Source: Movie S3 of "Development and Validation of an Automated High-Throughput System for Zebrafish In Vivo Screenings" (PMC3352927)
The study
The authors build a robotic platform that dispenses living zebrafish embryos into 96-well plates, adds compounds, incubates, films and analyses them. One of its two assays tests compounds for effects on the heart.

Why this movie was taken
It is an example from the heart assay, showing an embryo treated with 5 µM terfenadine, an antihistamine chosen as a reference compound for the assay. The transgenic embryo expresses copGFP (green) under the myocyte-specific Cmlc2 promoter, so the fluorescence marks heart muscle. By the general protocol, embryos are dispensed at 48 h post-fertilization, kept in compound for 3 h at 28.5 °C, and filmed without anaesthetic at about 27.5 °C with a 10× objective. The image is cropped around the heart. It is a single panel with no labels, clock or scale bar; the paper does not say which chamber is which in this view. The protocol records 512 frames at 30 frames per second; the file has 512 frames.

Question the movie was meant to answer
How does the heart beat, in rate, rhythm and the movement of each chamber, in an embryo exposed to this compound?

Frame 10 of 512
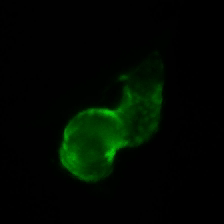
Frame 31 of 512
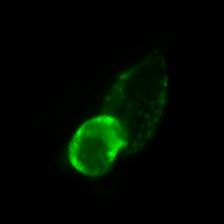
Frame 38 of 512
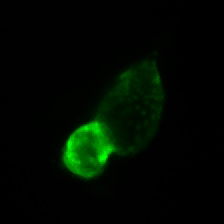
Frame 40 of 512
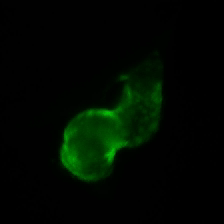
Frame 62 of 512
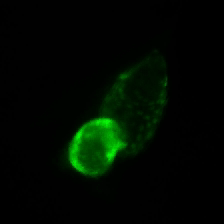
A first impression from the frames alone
The ventricle reopens unevenly on the blocked squeeze: a dented outer wall and a bright apical patch that relax late. Seen: each time the first, unanswered squeeze inflates the ventricle (frames 10-11, 40-42, 70-73, 101, 131, 161-162), its outer wall has a shallow notch. A brighter patch sits toward the apex while the muscle nearer the atrium is already thin and dim. Both fade over the next several frames (16 to 21, 47 to 53, 136 to 141, 167 to 172). They are absent when the second squeeze fills the ventricle (84, 115, 146, 177). Inference: part of the ventricle may still be contracted or stiff when the blocked impulse arrives, giving a visible map of uneven recovery. Known: hERG block prolongs repolarization, and uneven repolarization promotes block and arrhythmia. Alternatives are a thick, half-collapsed wall unfolding passively, contact with the pericardium, or wall overlap. The notes mention the fading patch but not the notch or its restriction to the first filling.

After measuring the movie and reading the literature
Dented heart wall at the blocked atrial squeeze
In one drug-treated fish embryo whose ventricle answers only every second atrial squeeze, the ventricle's outer wall dents slightly in all 16 cycles measured when the unanswered squeeze refills it, but the bright patch beside the dent is mostly permanent and the movie cannot show what causes the dent.

What could not be tested comes first: there is no voltage, calcium, uncoupler or matched control here, so neither cause nor drug effect can be decided. Everything counted below is one embryo.

The heart beats 2:1: two atrial squeezes for each ventricular beat, with a ventricular cycle of 30-31 frames, about one second. The first squeeze inflates the ventricle without a beat following.

The dent is real but small. In 16 of 16 cycles, with five ways of drawing the edge, the left outer wall is more concave just after the first squeeze than at the second filling (0.88 against 0.13 pixel by the main rule), about 3% of the radius. It fades over about ten frames. It is not strictly confined: weaker concavities appear in late systole and ejection, and while four edge rules make it deeper than in ejection (15-16 of 16 cycles), the lowest threshold gives only 3 of 16.

The patch is mostly permanent. It is about twice as bright as the adjacent face at every phase, including the second filling. Its raw brightness falls as the chamber enlarges and rises again in 16 of 16 cycles around a brief shrinkage. Against this simple account, it is brighter at phase 5 than at phase 2 for similar area, and it does fade relative to the upper and lower faces. A small regional component therefore remains possible.

A late apex is not supported. On average, before the squeeze the lower wall has made 45% of its outward travel and the apex 26%, but the near-atrial wall 7-14%. I did not count this by cycle or remove whole-heart shift. The brightest wall before the squeeze lies near the future notch, which favours residual contraction there; once dented, that wall is dim between brighter flanks, which favours a crease.

The untreated heart shows no clear notch in 18 fills (0.44-0.77 pixel), but its largest value overlaps the smallest treated one (0.67), and it is one embryo in another view with a pigment cell and wall overlap. Drug specificity cannot be claimed.

The source paper reports 2:1 arrhythmia and plots example spectra; I found no mention of the dent in the passages read. Prolonged action potentials causing 2:1 capture are known. What is left is a minor shape detail: most likely a crease in an incompletely opened ventricle, with active tension or passive unfolding undecided.

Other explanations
1. Passive unfolding of a collapsed thin wall under a sudden asymmetric push (0.35, part of the 0.55). For: squeeze-locked, dim hinge between brighter flanks, patch roughly follows area. Against: patch is brighter at phase 5 than at phase 2 for similar area, and the notch does not deepen again when area dips.
2. Residual regional contraction from prolonged action potentials (0.20, part of the 0.55). For: last bright band lies at the notch site. Against: dim notch, lower and apical outline opens earlier, patch contrast constant. No electrical signal.
3. Contact with pericardium, yolk or neighbouring tissue (0.15). For: steady location. Against: absent at second filling although the wall moves about 10 px further out. Neighbouring tissue is invisible in GFP.
4. Projection: overlap or rotation gives a brief two-lobed outline (0.20). For: widefield view; S1 also shows overlapped bright and dim lobes at filling; no out-of-plane data. Against: no comparable outer-wall notch in S1.
5. Edge-rule, compression or blur artefact (0.05). Against: 16/16 at phase 1 versus 13 with five rules, and lasts through slow frames. For: comparison with ejection depends on the threshold.
Remaining 0.05: unspecified.

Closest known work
Nearest opened paper: PMC7844309 (opened by passages), a review: hERG block, terfenadine included, prolongs the embryonic action potential so that only every other impulse captures the ventricle, and names dispersion of repolarization. Same kind of block; the passages read have no regional wall motion. Left as new: only the small dent and its timing in one embryo.
PMC3352927 (opened by passages): same movie, reports 2:1 rhythm, not the dent.
PMC6243390 (opened by passages): Cmlc2-GFP larvae, 6 µM terfenadine, whole-heart area traces and block; no regional shape in passages read.
PMC4161048 (opened by passages): voltage and calcium mapping in zebrafish embryos with contraction stopped by blebbistatin; a method for the test, no dent.
PMC5679653 (opened by passages): 4-D ventricular wall tracking and flow in other conditions, not 2:1 block.
PMC2771327 (Milan 2009): tried, not in the open collection.

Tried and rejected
Patch as a late-relaxing region: not adopted; contrast with the adjacent face stays 2.0-2.1 and brightness rises again at phases 4-5 in 16/16 cycles, although contrast with upper and lower faces does fall. Apical/upper wall brightness ratio as proof of a late apex: rejected, also high in early ejection (1.31 at phases 16-17). S2 as control: concavity large at all times (mean 1.77, fill 2.2-2.6). S4 and S5: no comparable filling. Shifting bright band in systole as drug-specific: not supported, since S1 also has one (about 239 to 218 degrees, not steady). Looped video: no identical frames. Ten searches gave no match; absence from this index is weak evidence.

